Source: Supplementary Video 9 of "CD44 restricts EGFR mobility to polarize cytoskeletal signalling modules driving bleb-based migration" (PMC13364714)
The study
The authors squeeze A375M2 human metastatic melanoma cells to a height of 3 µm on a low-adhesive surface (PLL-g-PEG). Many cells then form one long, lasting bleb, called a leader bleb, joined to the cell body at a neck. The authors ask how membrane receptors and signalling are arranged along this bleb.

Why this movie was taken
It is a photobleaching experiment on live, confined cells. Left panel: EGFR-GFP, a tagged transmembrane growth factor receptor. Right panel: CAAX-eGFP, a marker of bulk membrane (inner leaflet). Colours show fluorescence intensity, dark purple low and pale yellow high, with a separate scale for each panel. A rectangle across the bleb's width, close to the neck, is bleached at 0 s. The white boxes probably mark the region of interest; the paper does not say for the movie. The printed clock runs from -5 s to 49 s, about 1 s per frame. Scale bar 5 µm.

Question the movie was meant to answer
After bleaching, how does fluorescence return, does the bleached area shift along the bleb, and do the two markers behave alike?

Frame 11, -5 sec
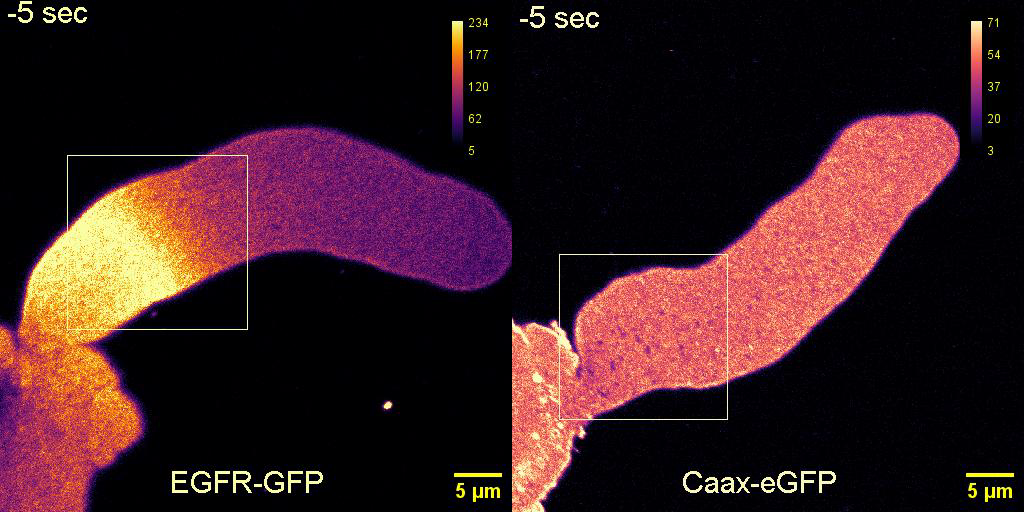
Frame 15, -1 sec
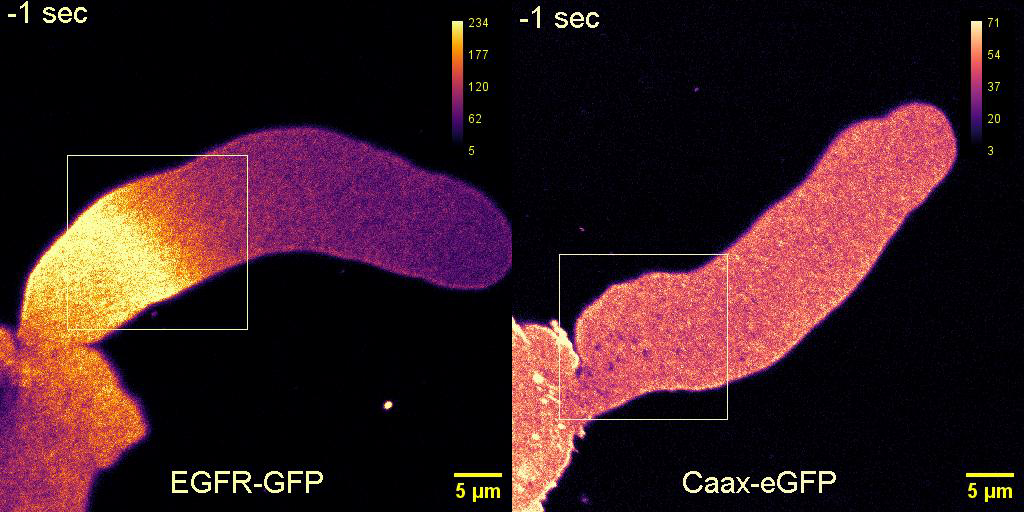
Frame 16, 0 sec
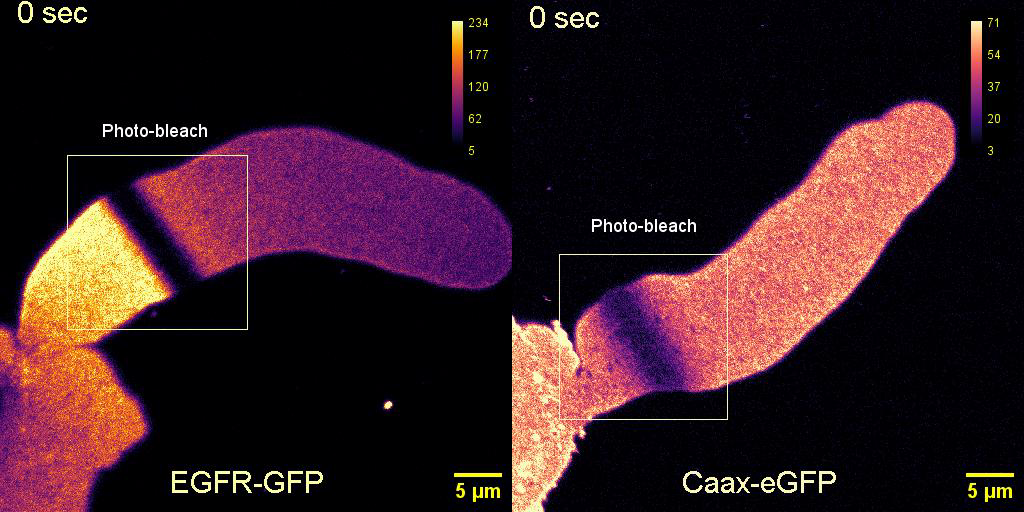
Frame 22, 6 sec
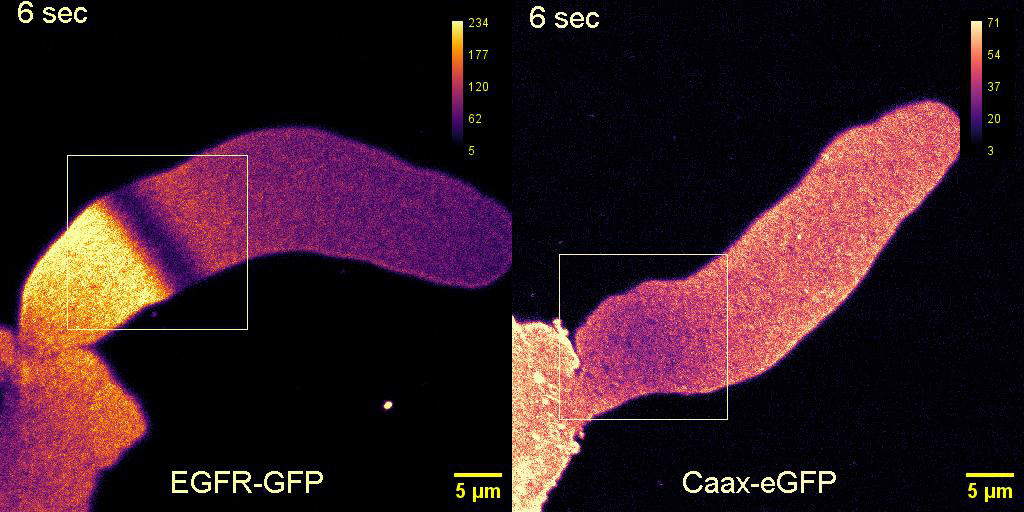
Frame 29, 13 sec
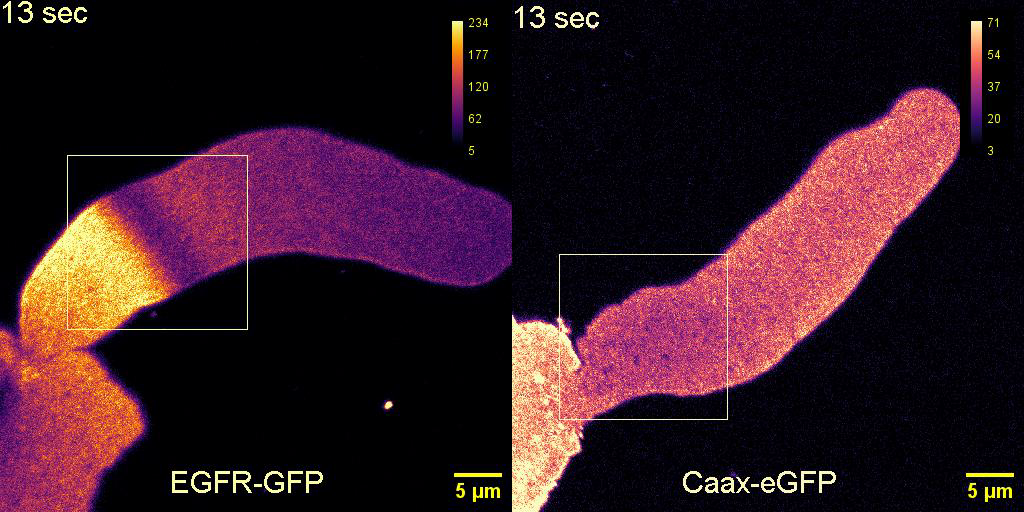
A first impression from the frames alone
EGFR forms a shelf-like dense zone with a fairly abrupt end, although its receptors are mobile. Seen: before the bleach, EGFR is dense in the base, drops over several micrometres, then declines only gently to the tip. The bleached band refills mainly from the dense side and the dense membrane beside it dims, so receptors exchange. Inference: free diffusion at the estimated 0.15 µm² per second would blur a drop a few micrometres wide over minutes, so something probably renews it during the life of the bleb. A uniform rearward drift with uniform diffusion predicts a single exponential, whereas a shelf, a drop and a gentle tail look more like a zone of reversible binding or slower mobility with its own boundary. Display saturation at the base makes the exact shape uncertain.

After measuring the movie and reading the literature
Mobile receptors pile up behind an edge
In 5 of 5 control or untreated blebs measured, a growth factor receptor rises from the neck to a crest and then falls over several micrometres; the receptors are seen to move, while what holds them there was not tested in these movies beyond one CD44-depleted bleb.

Tests that would settle the cause were not possible here: paired mobility and density in many cells, raw data, and a long unbleached record. What follows separates what is seen from what is inferred.

A leader bleb is a pressure-driven bulge fed with membrane from the cell body. The first reader saw EGFR crowded at its base with a fairly abrupt end and argued that mobile receptors need something to renew such an edge.

Seen: EGFR rises from 192 at the neck to about 247 at 11 µm, falls to about 110 by 22 µm and declines gently to 59. It is a crest more than a shelf; clipping hides its true height. In 5 of 5 control or untreated blebs, a drop with a tail fits better than one exponential, although fits that start at a rounded maximum favour this. The drop is not always abrupt: about 5.5 µm in Videos 8 and 11, 10.5 µm in Video 12 control. The single CD44-depleted bleb is almost flat.

Seen: receptors exchange. The stripe refills and both flanks dim. Uniform diffusion fits worst. Slower movement in the dense zone fits better, but the data do not separate binding from lower diffusion.

Evidence for retention is thin. In the 1 unbleached control bleb the edge did not widen over about 100 s, while diffusion at 0.07-0.17 µm²/s should have widened it to 7-9 µm. At the paper's own 0.023 little widening is expected, and the peak itself fell by 24 levels, more than blurring predicts, so the zone was losing contrast. In the 1 paired-FRAP cell, base receptors were 2.2-2.5 times slower and 2.4 times denser, as rapid reversible binding predicts. The main movie does not confirm equal factors: its fits give a 5.4-fold mobility difference against a clipped density ratio of 4.0, and prefer a steeper dependence.

The reader's inference is partly right. Failing a single exponential does not show two zones, because flow varying along the bleb also gives peaks and drops in the paper's model. The paper argues against flow using jasplakinolide; the 1 such bleb here had a shallower drop that moved outward.

The main answer is already the paper's: CD44, ERM proteins and actin restrict EGFR at the rear, with slower base recovery in 16 blebs. Its Fig. 2c shows the crest, and Reviewer 2 asked why EGFR peaks a quarter of the way along while CD44 peaks at the base. I did not see the reply. Left over are two single-cell refinements and an unexplained crest.

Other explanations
1. Lower diffusion at the rear without retention, supplied from the cell body (the paper's model): about 25%. For: fits the stripe nearly as well (RMS 4.79 against 4.32). Against: a base source without flow or binding does not obviously give a crest beyond the neck, and low D alone does not enrich at equilibrium (established knowledge).
2. Rearward transport by actin flow: about 12%. For: the paper's flow model gives interior peaks and drops (Extended Data Fig. 2k), so failing one exponential does not exclude it; the 1 jasplakinolide bleb had a shallower drop whose fitted midpoint moved outward from 16.7 to 22.2 µm over 90 s. Against: the paper finds no change of polarity index with jasplakinolide, and stripes move forward.
3. A leftover of bleb growth being erased: about 8%. For: contrast falls in Video 8. Against: width does not grow over 100 s in that bleb, and receptors exchange in seconds.
4. Display or geometry: clipping flattens the main movie's crest but cannot make the drop, which recurs in less clipped movies. Uneven membrane is made unlikely by the paper's flat CAAX mean (Fig. 4i), but my own CAAX check of the bleb base failed, so this is untested in this movie.

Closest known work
PMC13364714 (source paper, opened): the only paper opened. Same gradient, crest in the mean, slower mobility at the base, and CD44/ERM cause. Left as new: edge width over time (1 bleb) and the density-mobility match (1 cell).
Not opened, search abstracts only: PMC7548125, CD44-spectrin picket fence altering bystander receptors in endothelium, same kind of mechanism, no bleb; PMC3619129, ERM proteins anchoring receptors in the T-cell uropod, rear enrichment in another cell; PMC8253594, cofilin and actin flow in melanoma leader blebs.

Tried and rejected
CAAX geometry control: the hand-drawn line missed the bleb base; only the flat outer part (164-174) is usable. Logistic amplitude and position trade off where there is no plateau, so widths were read from 80% and 20% crossings. Video 11 edge over 32 s: the line runs through the bleached base spot (peak falls 211 to 190 and 80-20% from 5.7 to 4.7 µm) and its tail crosses the printed ring, so it is not used as evidence of persistence. Video 12 control over time: 80-20% went 10.5, 14.3, 13.5, 11.8, 11.4, 11.9 µm; disturbed by the bleached spot and imaging bleaching, and no support for a fixed edge. F-tractin in Video 8 DMSO: actin is broad and peaks near 17-20 µm, no step at the EGFR edge, 1 cell. Video 6 after whole-bleb bleaching: a faint crest near 19 µm remains, but unbleached residue and returned receptor cannot be separated. FRAP half-time was not compared between the two Video 12 cells. The Peer Review File has no extractable text.

